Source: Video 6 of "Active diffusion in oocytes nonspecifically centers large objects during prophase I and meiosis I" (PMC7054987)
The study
The authors combine 3D computer simulations with microinjection of inert objects (oil droplets and latex beads) into mouse oocytes, to study how objects of different sizes move in the cytoplasm and what part the actin meshwork plays.

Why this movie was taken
It is the small-particle part of the tracer experiments. A live oocyte from an OF1 mouse, kept arrested in prophase I with milrinone at 37°C, was injected with a high concentration of 0.1 µm fluorescent latex beads. No actin drug is mentioned for this movie. Single panel, greyscale spinning disk fluorescence; bright spots are injected bead material, and spot intensity was used to estimate particle size. Actin, membranes and the nucleus are not labelled. One image every 500 ms; the caption gives a duration of 500 s, but the file's frame count does not clearly match this, so total time is uncertain. No clock or scale bar is visible in the frames supplied. The first frame is nearly black and blocky, which looks like a video compression artefact.

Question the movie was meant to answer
How are the injected particles distributed in the oocyte, how do they move over short times, and does their movement have any preferred direction or depend on their size?

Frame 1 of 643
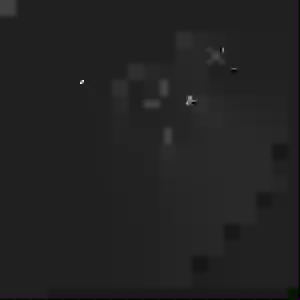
A fully grown mouse oocyte is held in prophase I: milrinone blocks PDE3A, so cAMP stays high and the oocyte cannot resume meiosis. Other work shows that its cytoplasm contains a dynamic actin meshwork, nucleated by formin-2 and Spire on Rab11 vesicles. In prophase, myosin V makes these vesicles wander by active diffusion, which positions the nucleus; the long-range run of vesicles to the cortex was described later, at metaphase (PMC5021521). This traffic stirs the cytoplasm, and a gradient of activity from cortex to centre is thought to push the large nucleus inward.

The injected latex beads are passive probes of that environment. They carry no motor and should have no specific cargo role, so their motion should report thermal agitation, active stirring and obstruction by actin and organelles. A single 0.1 µm bead may slip through gaps in the mesh, whereas a cluster would feel its pushes and confinement more strongly. Spot intensity helps separate these cases, and a centring bias would appear as net inward drift rather than random wandering.

For now, the oocyte reveals little: a few compact bright points are probably bead material, but compression hides most of the signal, so dark areas cannot be read as bead-free cytoplasm or nucleus. Arrest is inferred from milrinone, and one frame says nothing about motion.

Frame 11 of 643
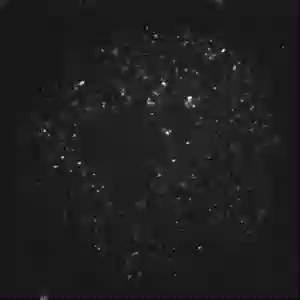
The oocyte now shows injected beads dispersed through much of its cytoplasm, with no single central pool. Their sudden appearance is compression resolving, not beads spreading. They surround a rounded, nearly bead-free region, somewhat off-centre and about a third of the cell's width, which is probably the prophase nucleus (germinal vesicle). Its size fits, and an intact envelope should exclude 0.1 µm beads because nuclear pores pass cargo only up to about 40 nm. A large organelle-rich patch is less likely but cannot be ruled out without a nuclear label. The earlier caution about dark areas can therefore be relaxed for this region.

Bead material spans a wide range of brightness. The brightest patches, several near the presumed nucleus, are probably clusters, while faint points may be single beads or lie out of focus. The bright spots visible from the start stay almost in place, but the compression could hide small steps, so this is not yet evidence of confinement or of any directional drift.

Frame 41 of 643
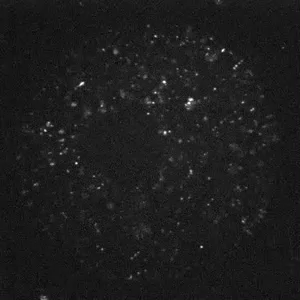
The oocyte's cytoplasm keeps its larger bead clusters close to their original places while allowing small local displacements. Over about 15 s, if each frame is one 500 ms image, the brightest groups barely move. A bright spot beside the presumed nucleus creeps away from it, while another near the opposite cell edge shifts slightly the other way, so the whole oocyte is not simply sliding. Both steps are under about 1 µm, assuming a typical 80 µm oocyte. Crowding and the unlabelled actin meshwork could hold clusters back, but viscosity alone could also do so.

Several fainter spots near the nucleus fade or change position. They may be smaller and more mobile, or have left the focal plane, but the picture also sharpens abruptly here, so their timing is unreliable. No shared inward drift is evident.

With finer detail restored, the rounded region remains nearly bead-free while more beads appear around it, strengthening its reading as the germinal vesicle.

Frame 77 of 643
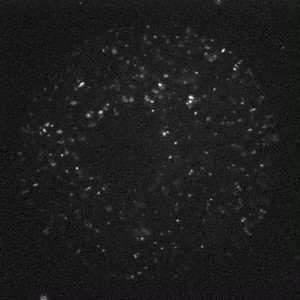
The cytoplasm around the presumed germinal vesicle is moving bead material by up to about 1.5 µm in roughly 18 s (same 80 µm assumption), but not all one way. One bright spot drifts toward the nucleus while a fainter neighbour moves away, and a bead at the opposite nuclear edge slides along the boundary, mostly late in the interval. These opposing paths fit local stirring or random diffusion better than shared centring, and the two cannot be separated without longer tracks or actin removal.

Several blurred spots along the nuclear border gradually become compact while others stay sharp, so beads probably moved axially into focus; recompression may add to this. None visibly enters the bead-free region.

Many spots near the cell edge barely move. They may be held in the cortex, or stuck to the oocyte's surface. The brightest group also stays put, but the drifting bright spot shows that intensity alone does not predict mobility here.

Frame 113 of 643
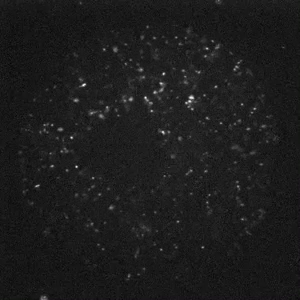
The oocyte's cytoplasm is moving bead material in three dimensions. At one side of the presumed germinal vesicle, two sharp spots gradually blur over about 18 s, and one also drifts nearly 2 µm away from the nucleus. At the opposite border, a dimmed spot becomes bright again and another comes into focus. A focus shift of the whole oocyte, or recompression alone, explains this poorly, so individual beads are probably moving axially by about a micron. Brightness in one frame is therefore an unsafe guide to particle size.

A close pair beside the nucleus separates from roughly 1 to 2 µm, so these are independent particles rather than one aggregate. Elsewhere on the border, a bright spot drifts about 1 µm toward the nucleus while its neighbour shifts slightly the other way. This mixture still fits diffusion or local actin-driven stirring, not shared centring.

The brightest group stays put. One bright spot at the cell edge dims and probably slides along it, so not all peripheral beads are firmly held.

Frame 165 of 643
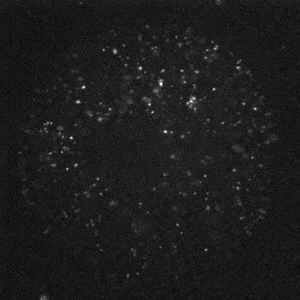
The oocyte's cytoplasm moves neighbouring beads partly together here, while mixing others apart. Over about 26 s, a pair beside the presumed germinal vesicle shifts roughly 1 µm away from it with its 2 µm spacing almost unchanged, and a third bead shifts the same way. Shared local displacement hints at a common push, perhaps from actin-driven stirring, although diffusion could produce this by chance. On another side, a bright spot creeps about 1.5 µm toward the nucleus, then blurs, so no common centring appears.

Along one nuclear border, several spots gradually blur while close neighbours sharpen, and a bright bead near the cell edge fades from view late on. Spots outside the oocyte keep their position and focus, favouring axial bead movement over focus drift.

The brightest group loosens into distinct points without travelling far. It is probably several particles, not one large cluster as I implied, so its persistence says little about size dependence.

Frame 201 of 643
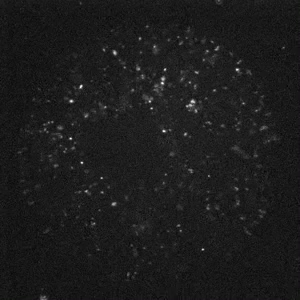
The oocyte's cytoplasm appears to shift beads in local neighbourhoods, with different directions on different sides of the presumed germinal vesicle. On one flank, two neighbours approach the nucleus: both step about 1 µm within roughly 3 s, then one creeps on, sharpens and ends almost 2 µm closer while the other fades. A third bead farther along this border also edges inward by about 1 µm. On the next stretch of border, several beads shift 1-2 µm outward or along the nucleus, one of them steadily.

This regional agreement strengthens the hint of shared stirring, perhaps by the actin meshwork, but a few beads could still agree by chance and a slight movement of the nucleus could contribute. The contrasting directions argue against simple whole-cell sliding and show no common centring.

A blurred spot beside another part of the border sharpens late, probably by axial movement. The brightest group rearranges slightly but stays put, and most cell-edge beads barely move. Both bright and faint beads travel, so no size dependence emerges.

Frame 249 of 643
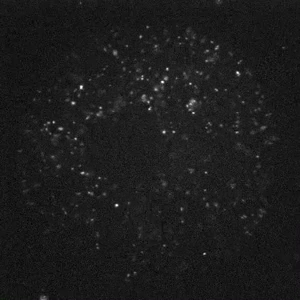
The oocyte's cytoplasm carries a whole patch of beads on one flank toward the presumed germinal vesicle. They hardly move for the first 4-6 s, then at least five go the same way over the next 18 s: three travel 2-3 µm and brighter neighbours nearer the border 1.4-1.6 µm. Several dim as they go, probably tilting out of focus. A ring of bright beads a few microns farther from the nucleus stays nearly still, so the moving region shears past its surroundings. Independent diffusion would rarely send so many neighbours the same way, so this favours a local flow or a sliding actin mesh, although neither is labelled.

On the adjoining stretch of border a bead creeps almost 3 µm along the nucleus, fairly steadily after a 4 s pause. On the opposite border, a faint bead separates from its bright partner, from about 2 to 3 µm, while the partner stays level and briefly blurs, probably moving axially. Far from the nucleus, a bright bead drifts about 1.5 µm toward the cell edge. About seven in ten beads near the nucleus move inward here, but mostly because of that one patch, so this is not yet centring.

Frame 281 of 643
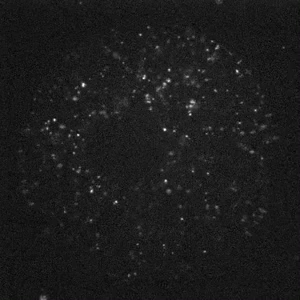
The oocyte's cytoplasm shifts many beads together along one side of the presumed germinal vesicle. Over about 16 s, beads on one flank and around the adjoining border creep roughly 0.5-1.5 µm in the same sense along the nucleus. Bright and faint beads take part, while particles outside the oocyte and many at its edge stay nearly still, so stage drift is unlikely. This adds to the evidence for shared flow, perhaps actin-driven. A bead on the opposite flank does not continue the circuit, arguing against simple rotation of the whole perinuclear cytoplasm. Beads on the facing border instead approach the nucleus by about 0.7 µm, so a slight shift of the nucleus itself, dragging its surroundings, remains possible.

Local mixing persists within this pattern: a close pair on the nuclear border separates from about 1.5 to 3 µm as its brighter member dims. Elsewhere along the border, a blurred spot sharpens within the first 8 s and others appear while some blur, consistent with axial movement. The mainly sideways motion still shows no centring.

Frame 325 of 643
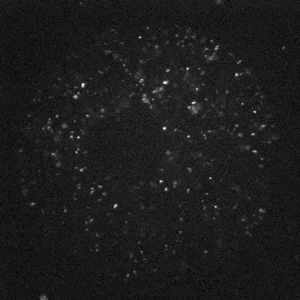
The oocyte's cytoplasm strongly hinders the beads it lets us follow. In water, a 0.1 µm bead would diffuse some 20 µm in these 22 s, whereas trackable spots near the presumed germinal vesicle travel only about 0.5-1.5 µm. Viscosity, organelle crowding, the actin mesh or clumping could each slow them, and faster beads may escape notice by leaving focus.

The shared creep along the nucleus has broken into smaller patches, and most of them now point inward. About seven in ten beads around the nucleus edge toward it, by 0.3-0.4 µm on average, on several sides at once. This is the pattern a centring push would give, but so would a few patches agreeing by chance, or the round nucleus sinking slightly through the focal plane so that the rim seems to shrink; only persistence could tell. Another border bead stays still for about 7 s, steps 1 µm outward within 4 s, then nearly stops, perhaps after a local push or release from a crowded pocket.

One spot beside the nucleus sharpens and then blurs again, consistent with a brief axial excursion. The brightest group shifts less than about 1 µm, so it is not fixed.

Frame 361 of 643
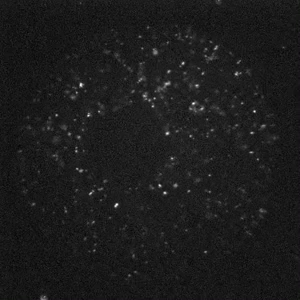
The oocyte's cytoplasm moves most beads around the presumed germinal vesicle outward, undoing the inward tendency of the last interval. About three quarters of them move away, by roughly 0.4 µm on average, so that tendency was not a steady centring push. A slight axial movement of the nucleus could also make its rim seem to shrink and then widen.

A patch along one flank moves together. A bright border bead creeps nearly 2 µm along it in about 18 s, fastest in the last 3-4 s. Farther along, a bright pair shifts just over 1 µm the same way with its roughly 3 µm spacing unchanged. Such coherent motion favours local flow or a moving actin mesh over independent diffusion, although chance remains possible. Beads on the opposite flank barely move, so a turning nucleus is a weaker explanation. Nearer the cell edge, a bright bead moves about 2 µm outward in two bursts separated by near-stillness, while another edges inward by about 1 µm.

The brightest group opens from a haze into points around a darker gap about 3 µm wide, confirming several particles. They may surround an organelle cluster, or simply have come into focus. Other spots sharpening near the border also suggest axial movement.

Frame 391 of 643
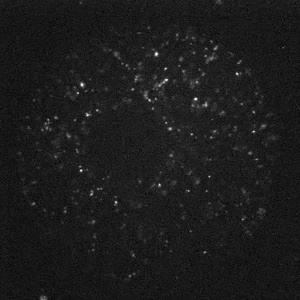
The oocyte's cytoplasm carries a bright border bead back the way it came. The bead that had just crept nearly 2 µm along the presumed germinal vesicle turns round almost at once and, over about 15 s, creeps some 1.5 µm back along and slightly away from the nucleus. Such a quick reversal fits fluctuating local stirring or diffusion better than steady transport.

A broad patch on this side moves with it. The brightest group, about 12 µm away, shifts nearly as far in the same direction, and several beads between and around them follow by about 0.5-1.5 µm. This agreement favours shared local flow or a deforming actin mesh over independent diffusion, although neither is labelled. The group had mostly stayed put; its travel shows that it is not anchored. The shift stays regional: a bead beside the patch moves over 0.5 µm the opposite way, while bright beads on the far flank barely move. Another border bead edges about 1 µm toward the nucleus, so there is still no shared centring.

One bead near the cell edge sharpens within about 8 s and stays sharp, while two along another stretch of nuclear border blur at different times, consistent with separate axial movements.

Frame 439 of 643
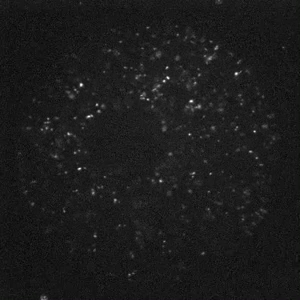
The oocyte's cytoplasm partly reverses the last regional shift, as expected if stirring fluctuates locally instead of flowing steadily one way. The border bead and the brightest group, which had moved slightly away from the presumed germinal vesicle, now approach it by roughly 1.5-2 µm over about 24 s. They do not travel as a rigid unit: the bead moves most in the first 4 s, while the group barely moves for 8 s, then creeps steadily. Separate pushes within a deformable actin mesh could explain this, but slow diffusion remains possible.

Other border beads approach the nucleus by about 0.5-1 µm, making inward movement commoner here. Yet one on the opposite flank and a pair farther from the nucleus edge outward, so centring is not established. That pair also pulls clear of the chain behind it, another sign of local mixing.

Near the cell edge, a bright bead blurs within about 4 s and stays blurred while neighbours remain sharp, probably after moving axially.

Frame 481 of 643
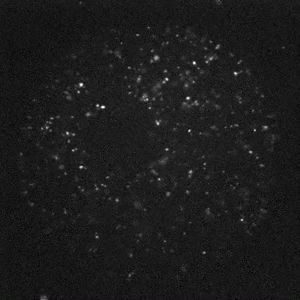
The cytoplasm around the presumed germinal vesicle again moves mostly inward. On one flank it continues its regional shift along and slightly toward the nucleus: over about 21 s, a border bead moves just over 2 µm, mostly in the last 7 s, while another farther along creeps about 1.5 µm in a similar direction. A bright bead in a group about 10 µm away follows by roughly 1 µm. Such loose agreement suggests local flow or a deforming actin mesh, but unequal steps leave room for diffusion.

Beads on the facing lower border also approach, by about 1 µm, so that some seven in ten beads around the nucleus edge toward it, by about 0.3 µm on average. A nearby pair still moves outward, and an earlier inward spell was soon undone, so this is not yet evidence of sustained centring; the nucleus shifting slightly through the focal plane could look similar. Beads near the nucleus keep skirting the bead-free region without entering.

Elsewhere on the border, one spot sharpens within about 10 s, while a bright pair some 5 µm away blurs over the following several seconds. Their opposite focus changes argue against whole-cell focus drift and suggest separate axial movements, perhaps from a locally tilting mesh.

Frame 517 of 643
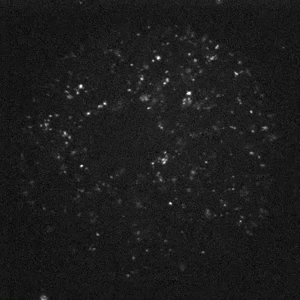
The cytoplasm now moves several beads away from the presumed germinal vesicle, against any centring bias. One bead beyond the nuclear border sharpens within about 9 s and travels steadily some 3 µm outward over 18 s, while the brightest group reverses its earlier approach and its bright bead creeps about 1.5 µm outward. Such reversals fit fluctuating local stirring, perhaps by actin, but slow diffusion is not excluded.

A close pair on the nuclear flank turns by about 45° while keeping its spacing near 1.5 µm. Local shear or a deforming mesh could rotate it, or the beads may be physically linked.

Along the nuclear border, a hazy patch gradually resolves into several points after about 9 s, so it held multiple particles, not one large object. About 12 µm away, another group blurs and partly refocuses, a brief axial excursion. The bead-free region stays empty.

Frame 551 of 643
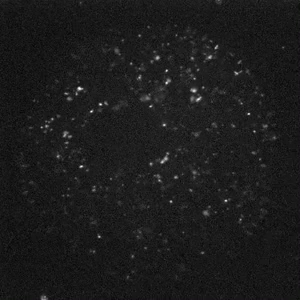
The cytoplasm keeps carrying beads away from the presumed germinal vesicle, now as a broad patch. The brightest group drifts another 1.5-2.5 µm outward over about 17 s, fairly steadily, and its square of points deforms because its members travel unequal distances. Several beads up to about 6 µm from it follow by about 1-2 µm. This looks like local flow with internal mixing, perhaps from the actin mesh, though diffusion is still possible. On another flank two faint neighbours move about 3 µm outward together. A bead on the nuclear border facing the group also edges about 1 µm outward, while another slides about 1 µm along the border, closing on its neighbours. About two thirds of the beads around the nucleus move outward, reversing the earlier inward spell, so there is no shared centring. If activity gradients push larger objects more strongly, little bias is expected for particles this small.

Beside the nucleus, a loose group narrows into a short chain within about 9 s and stays that way. Crowding or shear could align the beads, or some may have left focus. On another stretch of border, haze resolves into two points after about 8 s, then dims, consistent with a brief axial excursion.

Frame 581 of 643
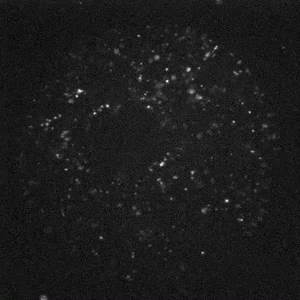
The oocyte's cytoplasm shifts beads on opposite sides of the presumed germinal vesicle in the same direction, which looks like the nucleus and its surroundings moving slightly as one. Over about 15 s, a short chain and its neighbours creep about 0.8 µm inward on one flank, a chain on the far side slides 1-2 µm along and away from the nucleus, and about a dozen faint beads along the next stretch of border all move outward by 0.7-1.2 µm. Beads farther along, some bright ones beyond the border and those at the cell edge barely take part, so the oocyte as a whole is not sliding. A local flow passing around the nucleus could look the same. Inward on one side and outward on the other is not centring.

Two bright border beads more than 25 µm apart both blur after about 3-5 s and stay hazy, probably by leaving the focal plane. Between them other beads stay sharp, and one farther from the nucleus comes sharply into focus after about 10 s, so whole-cell focus drift is unlikely.

The brightest group stops its outward drift, and one member fades. Nearby, a tight pair opens from about 1 to 2 µm, so local mixing continues despite the shared motion.

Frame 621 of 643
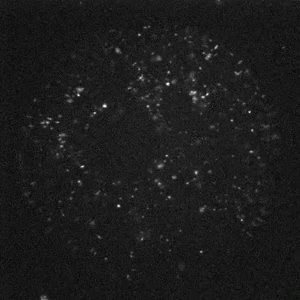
The cytoplasm brings two neighbouring beads together at the border of the presumed germinal vesicle. The end bead of a short chain slides nearly 1 µm along the border, mostly after the first 7-10 s, and its gap to the next bead closes from roughly 1.5 µm until they read as one brighter spot. They could be touching, or only overlapping within the resolution limit, so bright spots do not always mean large particles.

On two opposite flanks, whole patches slide along the nucleus in a similar sense. On one, a bright bead and several neighbours move about 1-1.5 µm; on the other, hazier beads move 1-2.5 µm, while brighter beads a few microns away go another way. A slight shift of the nucleus could contribute, but the disagreement within a few microns fits patchy stirring too. Inward and outward moves around the nucleus are about equal, so there is no centring.

Two spots beyond the border sharpen after about 10-13 s, while a bright one nearer the cell edge vanishes at about 7-10 s. Particles outside the oocyte hold position, so separate axial movements are likely.

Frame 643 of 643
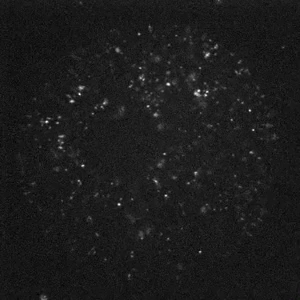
The oocyte's cytoplasm keeps loosening local bead groupings without drawing the beads toward its centre. On the nuclear border, the bright end of a short chain elongates after about 3 s and opens into separate points by 5-6 s. If this is the spot formed by last interval's merger, those beads were only overlapping, not stuck together.

On the facing border, three beads creep about 0.5-1 µm toward the presumed germinal vesicle, while the brightest group shifts just over 1 µm sideways and outward and one member fades. Bead haze strengthens at the edge of the bead-free region; it is probably out-of-focus material above or below the curved envelope, not nuclear entry. Nearby, another haze briefly sharpens and blurs again.

Overall, the movie shows slow, patchy, reversible motion and no consistent centring. Actin-driven stirring is plausible, but separating it from diffusion requires actin removal and longer tracks. Size dependence remains unresolved, because focus and overlap alter spot brightness.

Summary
The prophase-arrested oocyte acts as a crowded, viscous, probably actin-stirred medium. In other work, formin-2, Spire and myosin V keep its actin and vesicles moving and so position the nucleus (PMC5021521). Passive beads can report that activity, but thermal motion also moves them.

Beads are already dispersed once the image becomes readable (frame 11). They surround an off-centre, bead-free region about a third of the cell's width, probably the germinal vesicle, and none visibly enters it up to frame 643. Frame 643 is about 321 s at 0.5 s per frame, but up to 500 s if the caption is right, so all times could be about 1.6 times longer. Distances assume an 80 µm oocyte; sister oocytes with a scale bar measure about 73 µm, so they may be 10% too large.

Trackable spots usually move little: the median is about 0.6 µm in 15 s inside the oocyte and 0.3 µm within 6 µm of its edge, with occasional runs of 2-3 µm. Their mean squared displacement, about 0.5 µm² in 15 s, is several hundred times smaller than expected in water and grows slightly less than in proportion to time. Many change focus, consistent with axial movement. Neighbours often travel together (frames 201-281, 325-391, 517-581), then separate or reverse; one border bead reverses within seconds of frame 361. The overall distribution changes little while local arrangements keep changing.

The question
The movie answers this partly. Distribution is clearest: beads spread through the cytoplasm, unevenly in this optical section, and spare the presumed nucleus.

Motion is slow, patchy and reversible, with no lasting preferred direction. Around the nucleus, inward spells (frames 201-249, 281-325, 439-481; about seven beads in ten) are countered by outward ones (325-361, 481-551). Over the whole movie the mean inward step is 0.00 ± 0.01 µm per 15 s; since neighbours move together, the true uncertainty is larger, and a weak bias could still escape notice.

Size dependence is not resolved. The dimmest to the brightest quarter of spots move about equally (medians 0.54-0.62 µm in 15 s), but focus and overlap change brightness, and fast single beads may be missed.

This movie has no actin drug. In the sister droplet movies, the cytoplasmic texture of a drug-free oocyte keeps only about 65% correlation after 15 s and 11% after 200 s, against 98% and 87% with cytochalasin D. Actin therefore probably drives much of the stirring, though this is one oocyte each and not the same beads.

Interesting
1. Beads move in patches: 15 s displacements correlate at about 0.5 for neighbours 1.5-3 µm apart, 0.2 at 5-8 µm and nothing beyond 12 µm. Independent diffusion should not give this; a deforming actin mesh or local flow could. Confidence is high for shared motion, moderate for actin. Test: repeat the bead measurement with labelled actin and nucleus, before and after cytochalasin D.

2. Mobility rises from about 0.3 µm per 15 s near the cell edge to 0.7 µm in the deep cytoplasm. Cortical actin could hold the outer beads, or some may be stuck outside the membrane. Confidence is high for the gradient, low for trapping. Test: label membrane and cortical actin, locate beads in 3D, and repeat after actin disruption.

3. The nuclear rim alternates between net inward and outward spells (281-325 then 325-361; 439-481 then 481-551). The nucleus may bob through the focal plane, or stirring may fluctuate around it. Confidence is moderate for the alternation, low for its cause. Test: label the envelope and image in 3D.

4. The brightest group stays together for minutes although its points rearrange, with a gap of about 3 µm at frame 361. Beads may adhere around an organelle cluster or share a crowded pocket. Confidence is low, because focus could create the gap. Test: co-image mitochondria, ER and endosomes in 3D, and compare beads with a non-adhesive coating.

